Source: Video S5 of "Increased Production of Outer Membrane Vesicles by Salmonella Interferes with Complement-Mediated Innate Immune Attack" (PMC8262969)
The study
The authors purify outer membrane vesicles (OMVs) from Salmonella Typhimurium SL1344 (flagellin-deficient background) and test how the outer membrane protein PagC and related proteins affect OMVs and their interaction with serum complement.

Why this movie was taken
It is one of a set of nanoparticle tracking recordings made in scatter or fluorescence mode. This one is fluorescence mode (F-NTA, ZetaView instrument). No bacteria are meant to be present, only purified OMVs in liquid. They come from a ΔpagC Δrck ΔompX ΔpgtE quadruple mutant carrying a plasmid induced to express PagC. The OMVs were incubated with purified human Factor H, a complement inhibitor, washed, then labelled with anti-Factor H antibody and an Alexa Fluor 488 secondary antibody. Light in this channel is meant to report Factor H label; the images are greyscale, bright on black. Single panel, 640 by 480 pixels; companion movies show empty-vector and Rck-expressing OMVs. Frame interval, duration and scale are not stated, and no clock or scale bar is visible.

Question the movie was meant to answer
Is Factor H label detectable on particles in this OMV sample, and to what extent?

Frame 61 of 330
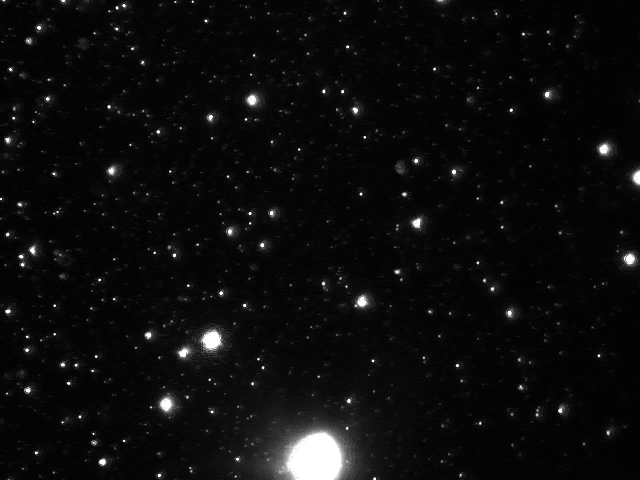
Salmonella sheds outer membrane vesicles (OMVs), small closed spheres of outer membrane that carry LPS and β-barrel proteins away from the cell. In serum, such vesicles can engage complement in place of the bacterium. Factor H normally restrains the alternative pathway on host surfaces, by helping factor I cleave C3b and by speeding decay of the C3 convertase, and pathogens can recruit it for protection. Rck is known from other work to bind it. These OMVs lack Rck, OmpX and the protease PgtE, which can degrade Factor H, so the test is whether PagC alone lets them hold Factor H through washing.

The suspension already contains many label-positive particles: numerous faint points, fewer bright ones, and one enormous saturated source. The dim majority may be single vesicles carrying few antibodies, while the brightest are probably vesicle clusters or antibody aggregates. Because OMVs are generally smaller than the optical resolution limit, spot size here reflects brightness and focus rather than vesicle diameter.

Signal is therefore detectable, but this frame cannot show that it is PagC-dependent, since leftover antibody or Factor H clumps would look the same. Nor does it give the labelled fraction, which requires the total particle count in scatter mode and the empty-vector control.

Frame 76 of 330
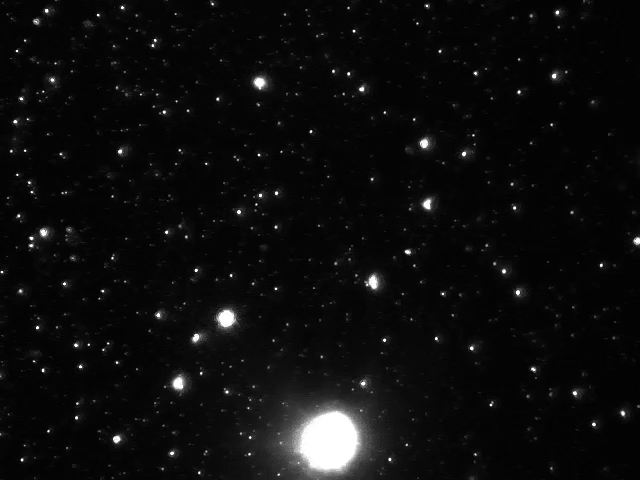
The labelled particles are being carried together through the liquid, and nothing suggests that they are gaining or losing Factor H. Bright and faint points keep almost the same arrangement while creeping slowly one way until frame 75. Between frames 75 and 76 they step farther than in all the earlier frames together, in nearly the same direction. Their positions relative to one another also scatter about as much in that one step as in roughly 20 ordinary frames of Brownian motion. A surge of flow would not increase random motion, so a pause in recording is the likelier cause. Nanoparticle tracking uses that random part, once drift is removed, to estimate particle size.

The bright particle nearest the enormous source flickers, dimming at frames 68, 70 and 73 and recovering each time, which fits tumbling of an irregular cluster and argues against bleaching or label loss. Another bright particle, near the far edge, moves against the drift and fades steadily from frame 67, probably by leaving the illuminated depth. A modest particle brightens sharply across the pause. Most points stay visible, so the label remains attached over this interval, but that does not establish stable PagC–Factor H binding.

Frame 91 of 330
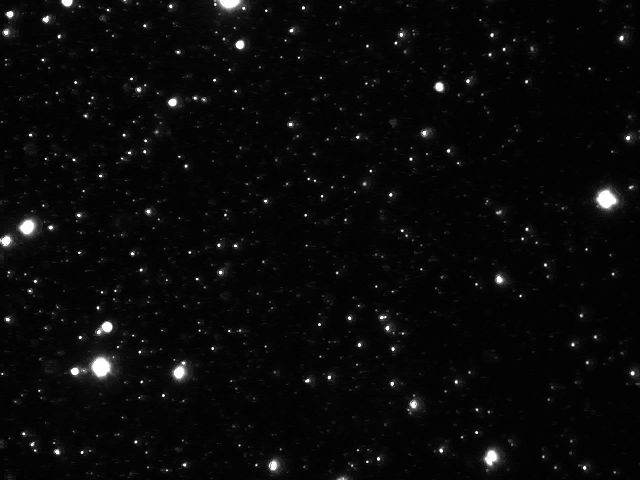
The Factor H–labelled particles did not reorganise here; the instrument most likely moved to another part of the chamber. Through frame 90 the same particles drift slowly together, then at frame 91 the whole arrangement is replaced at once, too abruptly for flow or label loss. With a pause halfway, the region just left was recorded as two bursts of 15 frames. In fluorescence work on this type of instrument, others have recorded 15 frames per burst at eleven chamber positions [PMC8508895], and two such bursts at each would make the 330 frames.

The new region again holds many dim points and a few bright ones, so labelled particles are not confined to one spot. It lacks the enormous source, probably a rare aggregate or contaminant.

Before the jump, the bright particle near that source dims and recovers repeatedly. That argues against bleaching or loss of Factor H in this particle and favours tumbling of an irregular cluster or movement in depth. Because orientation usually affects scattered light more than fluorescence, some leaked laser scatter is possible, so brightness is a poor measure of Factor H per vesicle.

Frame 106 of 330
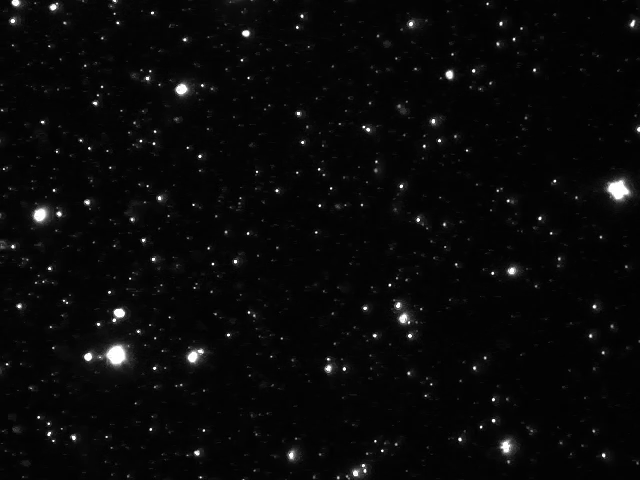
The Factor H–labelled particles are again carried along together, and most keep their signal, so the frames show no binding or release of Factor H. They creep slowly until frame 105, then step between 105 and 106 nearly twice as far as in the whole creep before it. The step keeps the direction of the creep, and both its length and the random scatter between neighbours equal about 24 ordinary frames. This is the second step to fall after exactly 15 frames, which supports a pause between two bursts of recording rather than a disturbance of the liquid.

Two bright particles break from the group. One lies beside a bright neighbour, the other among the lower particles, and both depart steadily from the path of their neighbours, then dim and are lost by frame 106. They are probably particles or aggregates at depths where the liquid flows differently, leaving the illuminated layer; settling of a denser aggregate is possible. The largest bright sources stay with the group, so brightness does not predict speed. Such outliers are poor evidence for single OMVs carrying Factor H through PagC.

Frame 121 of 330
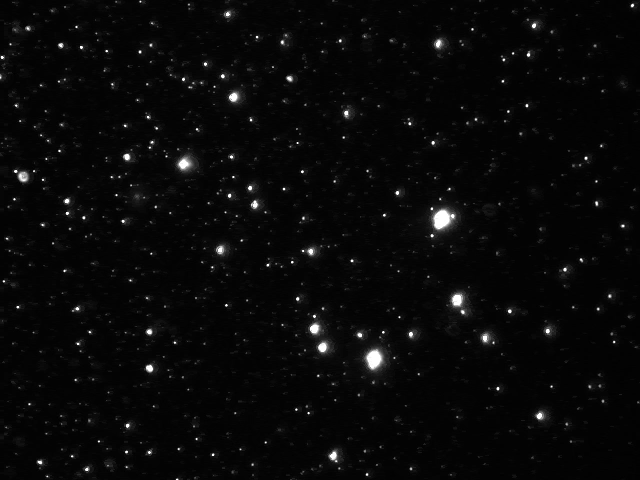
The Factor H-labelled particles keep most of their signal and drift slowly together through frame 120, with no further surge. By frame 121 another set replaces them, as expected if the instrument changes position every 30 frames. The steady drift after frame 106 also suits a pause between recording bursts.

Before the jump, individual signals change in opposite directions: one particle beside a faint neighbour dims between frames 106 and 108, another brightens at frame 111 and stays bright until 119, and one member of a small cluster flickers, bright at 107, 110 and 114–115 and dim between. Washing should have left little free Factor H or antibody to bind, and repeated recovery rules out simple loss, so tumbling is the best reading of the flickering cluster and movement in depth remains possible for the others. The new region supports a depth effect, because one particle there appears as an out-of-focus disc.

This third region again has many dim particles and a few very bright ones, probably aggregates. Label is therefore widespread in the sample, but its dependence on PagC remains untested here.

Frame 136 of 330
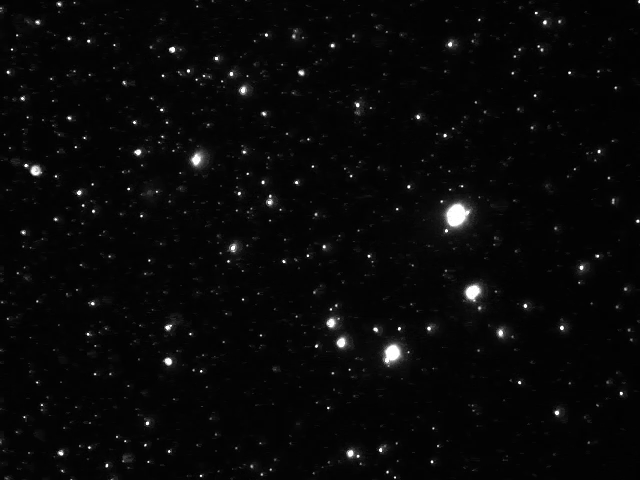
The Factor H–labelled particles are still passive passengers of the liquid, and most keep their label. They creep together until frame 135, then between 135 and 136 go nearly twice as far as in all the preceding frames. This third mid-block step again carries about 25 frames' worth of both drift and random motion, so a gap in acquisition explains it well. Lower particles travel about twice as far sideways as upper ones, so the liquid itself is probably sheared by convection or electroosmosis rather than the stage creeping.

The third-brightest source repeatedly changes outline, consistent with a tumbling aggregate, although saturation limits that reading. A central particle flickers, almost disappearing at frame 127 and recovering, then is dim again after the step, while another near the top flares at 130–132 and falls back by 133. Repeated recovery favours tumbling over Factor H loss. One disc-like particle develops a clearer ring, which points to a position out of focus. The signal shows lasting association with particles over this interval, but not that PagC is the receptor.

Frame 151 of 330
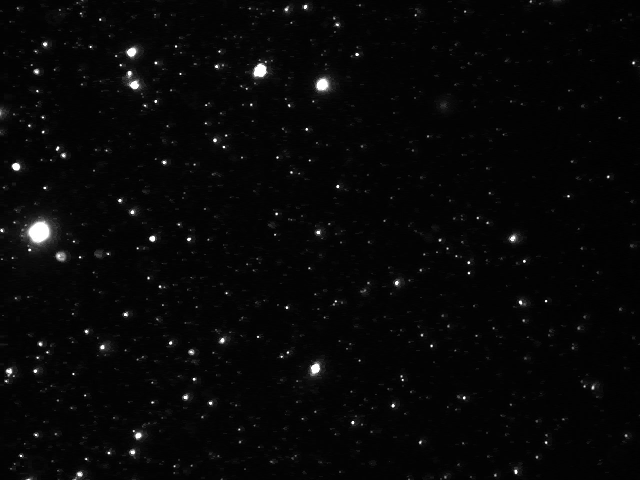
The Factor H–labelled particles continue as passive passengers, and most hold their label until the instrument moves on at frame 151. Through frame 150 they creep steadily in the same direction, with lower particles again going farther than those near the top, which supports sheared flow within the liquid.

The irregular bright source is now clearer: it is two-lobed from about frame 138, and its long axis swings round over the following frames, so it is probably a tumbling pair or aggregate rather than a single OMV. The two largest sources keep small companions at their edges as they drift, so those companions may be attached, though overlap in depth is possible. The ring-like particle grows fainter, probably by moving farther out of focus rather than losing Factor H.

The third change of region, again after 30 frames, brings another mix of many dim points, few bright ones and some defocused discs. Labelled particles look sparser or dimmer toward one side, but uneven illumination could cause this, so counts here are not a reliable measure of Factor H binding.

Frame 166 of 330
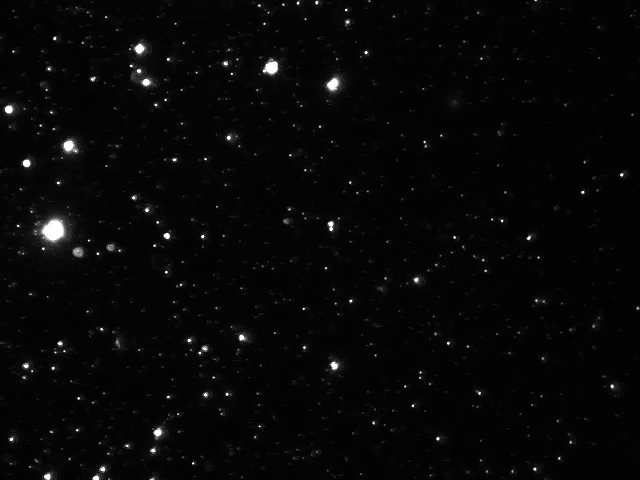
The labelled particles still travel as passive cargo, and the most informative event is repeated flashing rather than a lasting gain of signal. In a close pair above the largest source, the upper member brightens at frame 154, falls back at once, saturates at 160, falls back again, and is bright once more at 166. When dim at frames 151–153 it appears as two touching points. Washed particles should have little free label to capture, and none could be lost and regained this fast, so a small cluster tumbling through the light is the likeliest cause. Its partner stays alongside, so the two may be attached.

A blurred disc beyond the largest source becomes more compact and brighter by frame 166, as expected of a particle moving toward focus. Elsewhere, a bright irregular particle near the top waxes and wanes as its outline changes, and another resolves into a doublet by frame 166.

Particles creep until frame 165, then step forward in one interval; lower ones again move farther. This fourth mid-block step fits an acquisition gap, and such brightness swings make label per vesicle hard to read, leaving PagC dependence untested.

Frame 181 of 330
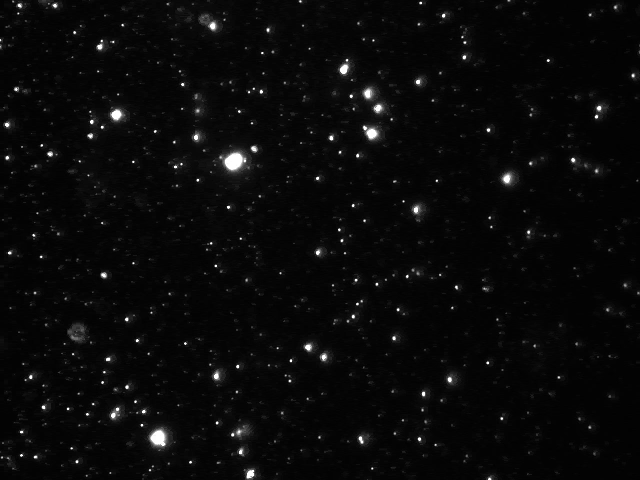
The Factor H–labelled particles creep together without a surge through frame 180, and one of them shows how poorly brightness tracks bound label. The flashing particle above the largest source saturates at frames 169, 174, 176 and 179, and is almost lost at 170, 173, 175 and 177–178, while its neighbours stay steady. In its dim frames it resolves into two or more touching points. Label cannot plausibly leave and rebind this fast after washing, and the particle never spreads into a defocused ring, so tumbling of an irregular aggregate is the best explanation. Because fluorescence from many dyes should not nearly disappear on rotation, leaked laser scatter may contribute.

The central doublet dims, and a faint particle moves away from its position, so it may have been a chance overlap. Nearby ring-like particles stay defocused, probably holding their depth.

Frame 181 brings a new region, with labelled particles again widespread and more bright ones, but PagC dependence remains untested.

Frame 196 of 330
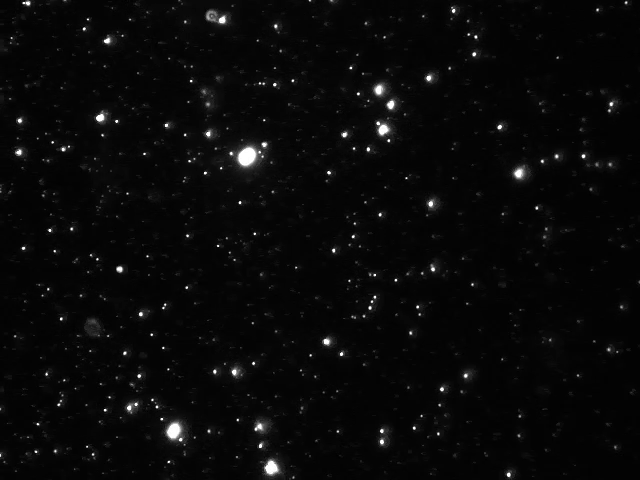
The Factor H–labelled particles mostly ride the same sheared flow, but one bright particle now travels against it. The particle in the upper part of the field, left of the largest source, moves steadily backward while its neighbours creep forward, and by frame 196 it is dimmer. These vesicles have no motor, so this particle probably sits in a counterflowing layer at another depth, or has a different charge if an electric field is acting. After frame 193 its backward travel increases along with everyone else's forward travel. A surge of flow should have pushed it forward, so this fifth mid-block step is best explained by an acquisition gap.

In the bright group nearby, the top member flickers, then fades to a faint point, while the lowest becomes irregular, elongates by frame 193 and is compact again at 196. These changes fit movement in depth and a tumbling aggregate, respectively. One ring near the top sharpens while another fades, also suggesting shifts in depth rather than Factor H exchange.

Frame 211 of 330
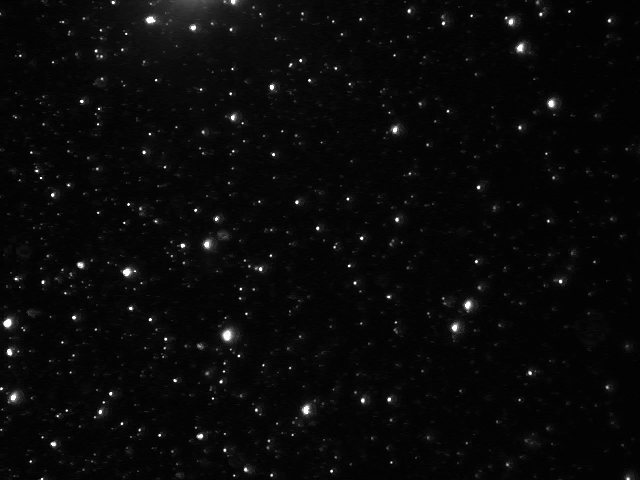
The largest signal gain here probably comes from a particle entering view or changing orientation, not from new Factor H binding. Below the largest source, where nothing bright stood at frame 199, a particle appears at frame 201 with a blurred halo and becomes one of the brighter ones by 206–209. The top member of the nearby bright group, which had faded, dims again at 201 and then returns brightly with a mottled outline. Its recovery argues against label loss. The group's lowest member turns irregular and lobed again, supporting a tumbling aggregate.

Most particles keep their label and creep forward together without a surge. The backward-moving particle fades to a faint point by frame 203, so its path can no longer be followed reliably.

At frame 211 a new region again holds widespread labelled particles, and a diffuse glow at its edge suggests a very bright source just outside. The sparser side seen at frame 151 recurs here, favouring uneven illumination over an uneven distribution of labelled OMVs.

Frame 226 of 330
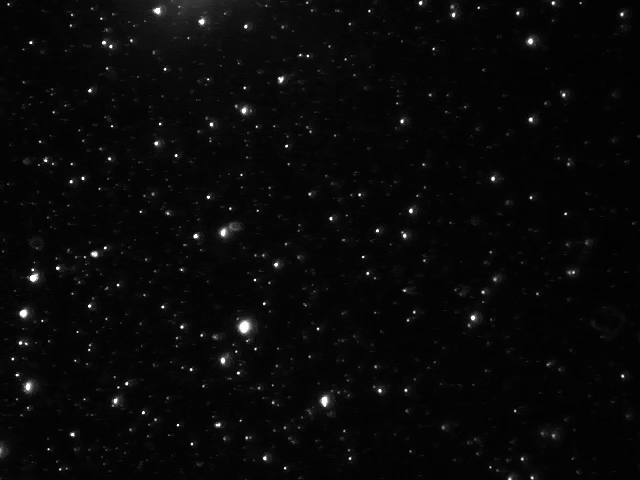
The labelled particles remain passive cargo, and two outliers show how signal can appear or vanish without Factor H binding or release. In the group of bright particles left of the largest source, a defocused disc moves across the shared drift, tightening into a bright-centred ring by frames 219–221 and into a compact point by 225. By frame 226 a bright particle lies farther along its path, probably the same one now in focus. Nearby, a bright particle outpaces its neighbours and veers the opposite way until frame 225, then is lost, probably having left the illuminated layer. Such steady, opposed paths fit layers of liquid moving differently, or local circulation, better than Brownian motion alone; settling alone would not send two particles opposite ways.

Below the largest source, another blurred particle brightens progressively from frame 216, as movement toward focus would give. The upper member of a pair instead flares at 214–215 and again at 222 before ending dim, which fits tumbling.

The rest creep, then step forward between frames 225 and 226, lower ones farther, as in earlier blocks. Label persists widely, but PagC dependence stays untested.

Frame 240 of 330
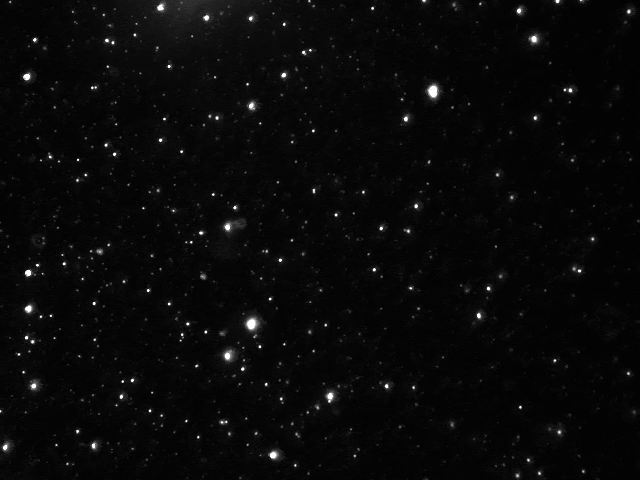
The clearest signal changes here are brief flashes, which fit tumbling aggregates better than Factor H binding or release. To the upper right of the largest source, a particle flares at frame 231, has almost gone by 237, then at 240 saturates in almost the same place. Another, above the largest source, is bright only at 235–238. Neither passes through a defocused ring, and many antibody dyes would not blink together, so leaked laser scatter again seems possible. Farther toward the sparse side, a particle also flares at 231 and then resolves into two touching points that move slightly apart, as a turning doublet would.

Elsewhere, particles creep together without a surge. In the bright group at the left, one member moves slowly backward while its neighbours go forward, and a third particle nearer the centre outpaces its neighbours, brightening and then fading to a mottled spot by 240. These steady departures probably reflect different flow layers.

Label therefore persists on most particles, but flashing sources make brightness, and even counts of bright particles, an unreliable measure of Factor H on OMVs.

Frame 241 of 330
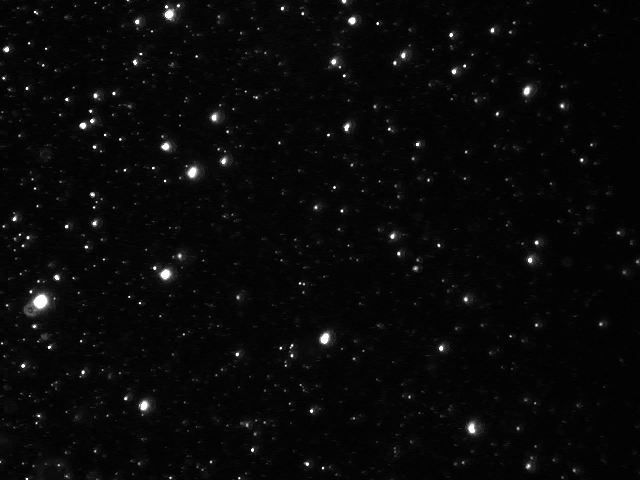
The Factor H–labelled particles did not rearrange between these two frames. The whole pattern is replaced in a single frame, as expected when the instrument moves to a new position every 30 frames, so no particle can be followed across the change and none gained or lost label.

The new region is the seventh seen, and it again holds many dim points and a scattering of saturated sources, so labelled material is spread through the chamber. The edge glow of the last region is gone, consistent with a bright source lying just outside that view. The same side is sparse and dim again, with about half as many detectable particles, which further favours uneven illumination over uneven OMV distribution.

Many faint particles look like short parallel dashes. Dashes along this same axis have appeared at the start of each recording burst, whatever the direction of drift, so they are probably a recording or encoding effect, not elongated vesicles or flow. A ring beside the largest source is probably a defocused particle at another depth, though attachment cannot be excluded. Label is detectable here too, but its dependence on PagC needs the empty-vector comparison.

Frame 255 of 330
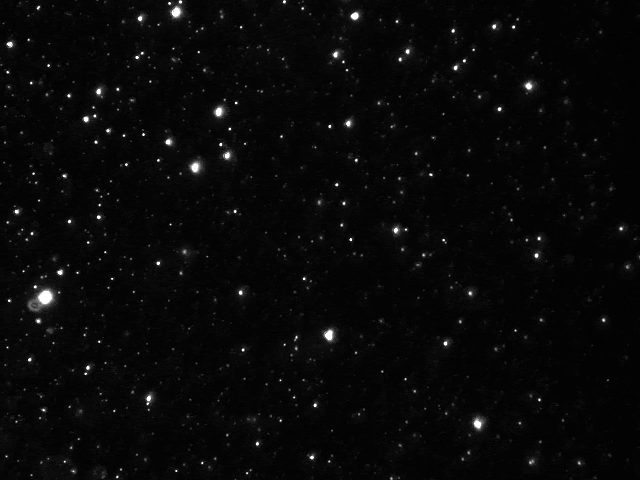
The Factor H–labelled particles remain passive cargo, creeping together without a surge, and most keep their signal. The clearest outlier is the saturated particle just right of the largest source. It moves steadily away from its small neighbour, shrinks sharply between frames 248 and 250, and is only a faint point by 255. Steady travel with fading fits a particle, probably an aggregate, crossing into a different flow layer and leaving the illuminated depth, rather than a vesicle shedding Factor H.

The strongest gain is again brief: near the top, one member of a close pair saturates at frames 244–246 and is faint again by 247, as a tumbling aggregate would. A bright particle in the lower part of the region is dimmer by frame 243, and its companion brightens beside it at 242–243 and 246–247, then stays faint. Opposite changes in neighbours again argue against bleaching or a general loss of label.

The ring beside the largest source keeps pace with it, making attachment more plausible, though shared flow would look the same. The faint dashes shorten over the first frames of the burst, so they say nothing about vesicle shape. None of this tests PagC dependence.

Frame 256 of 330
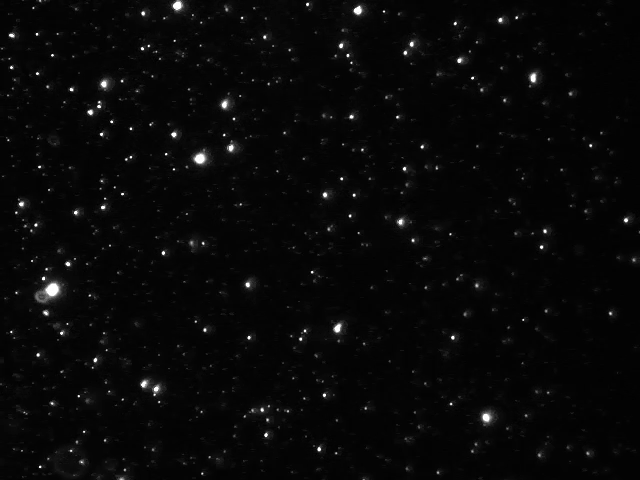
The Factor H–labelled particles did not suddenly accelerate; probably more time passed between these two frames than usual. The whole pattern steps forward in one interval, halfway through the 30-frame block, with particles lower in the field going farther sideways, as in earlier sheared drift. The step equals about 25 ordinary frames of drift, and faint neighbours scatter relative to one another by about 26 frames' worth of Brownian motion. A burst of flow would have raised the first without the second, so the agreement points to a pause. The faint dashes return without a new region, so they arise when recording restarts rather than when the instrument repositions.

Individual signals changed across the same gap. A bright particle appears beside one in the lower part of the field, a faint particle near the centre becomes bright, and others dim. Opposite changes in washed particles favour movement in depth or tumbling over Factor H exchange.

The ring still accompanies the largest source, which modestly strengthens the case for attachment. Most bright particles keep their label, but this says nothing about PagC dependence.

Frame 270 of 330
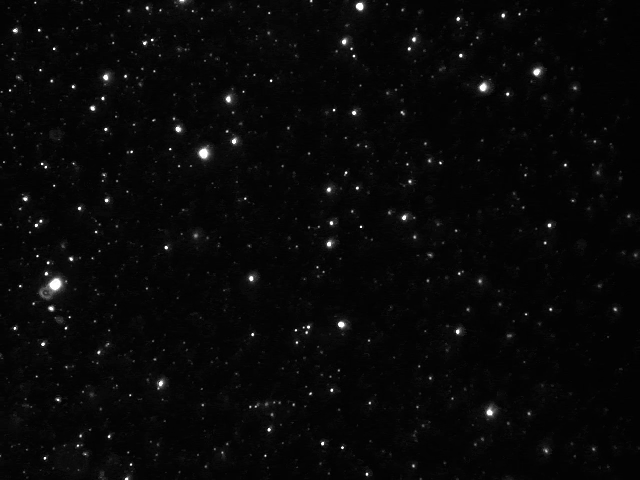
The Factor H–labelled particles creep on together without another surge, and the brightest changes are again brief flashes on particles that stay on their drift paths. In the lower pair, the left member saturates at frames 259 and 261, brightens once more at 264, and is no longer visible by 268, while its partner persists. At frame 263 two faint particles, one near the top and one near the centre, flare and are faint again by 265. A third, also central, flares for one frame at 261 and again at 267, then stays moderately bright. Swings this quick favour tumbling aggregates, possibly with leaked laser scatter, over movement in depth; Factor H exchange is unlikely.

By contrast, a faint particle at the upper right brightens steadily from about frame 260 while moving against the shared drift. A particle in a differently moving layer that is entering focus or the light sheet would behave this way.

The dashes shorten over the first frames, consistent with a recording restart. The ring stays beside the largest source, but attachment remains unproven, as does PagC dependence.

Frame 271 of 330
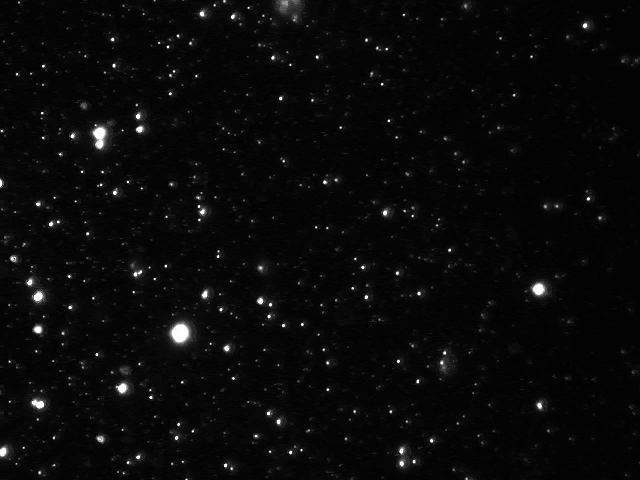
The Factor H-labelled particles neither moved nor changed label between these frames. The whole pattern is replaced at once as the instrument reaches the eighth region seen, so the former largest source and its ring cannot be followed further, and whether they were attached stays unresolved.

Labelled particles are again widespread, with many dim points, several saturated sources and a sparse, dim side that recurs across regions and fits uneven illumination. Two bright particles touch in the upper left, and two broad mottled patches appear, one at the top edge and one right of centre with compact points inside it. A single OMV is too small to show such texture, so the patches are probably defocused aggregates, though the points could merely overlap in depth.

The faint dashes return with the abrupt change, which fits a recording restart or poor video encoding at cuts, not elongated vesicles. Label is detectable here too, but clumps may carry much of it, and PagC dependence is still untested.

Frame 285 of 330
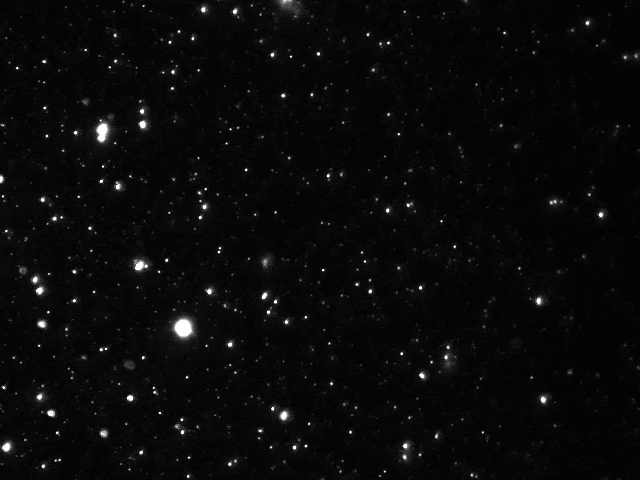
The Factor H–labelled particles creep along together without a surge, but several bright ones now travel against the drift, all roughly the same way and at about the same speed. The bright particle beside a faint disc, below the largest source, moves steadily backward while shrinking and dimming; the disc keeps pace with the group. A ring at the far left backs up as it blurs further, and the second-largest source, in the sparse region, backs up as it dims. Their similar speed despite very different brightness favours a counterflowing layer that they share, with loss of focus or illumination rather than of Factor H; settling of denser aggregates is possible. The largest source does not join them.

Near the left edge, one member of a touching pair moves steadily away by the same backward route, almost vanishing at frames 278–279 and brightening again, suggesting chance overlap rather than attachment. The upper-left pair stays together. Nearby, one particle dims, flares at frames 279–280 and 283 and dims again in place, while a small cluster of points brightens at 282 and most strongly at 285. Such flashes again suggest tumbling rather than label exchange.

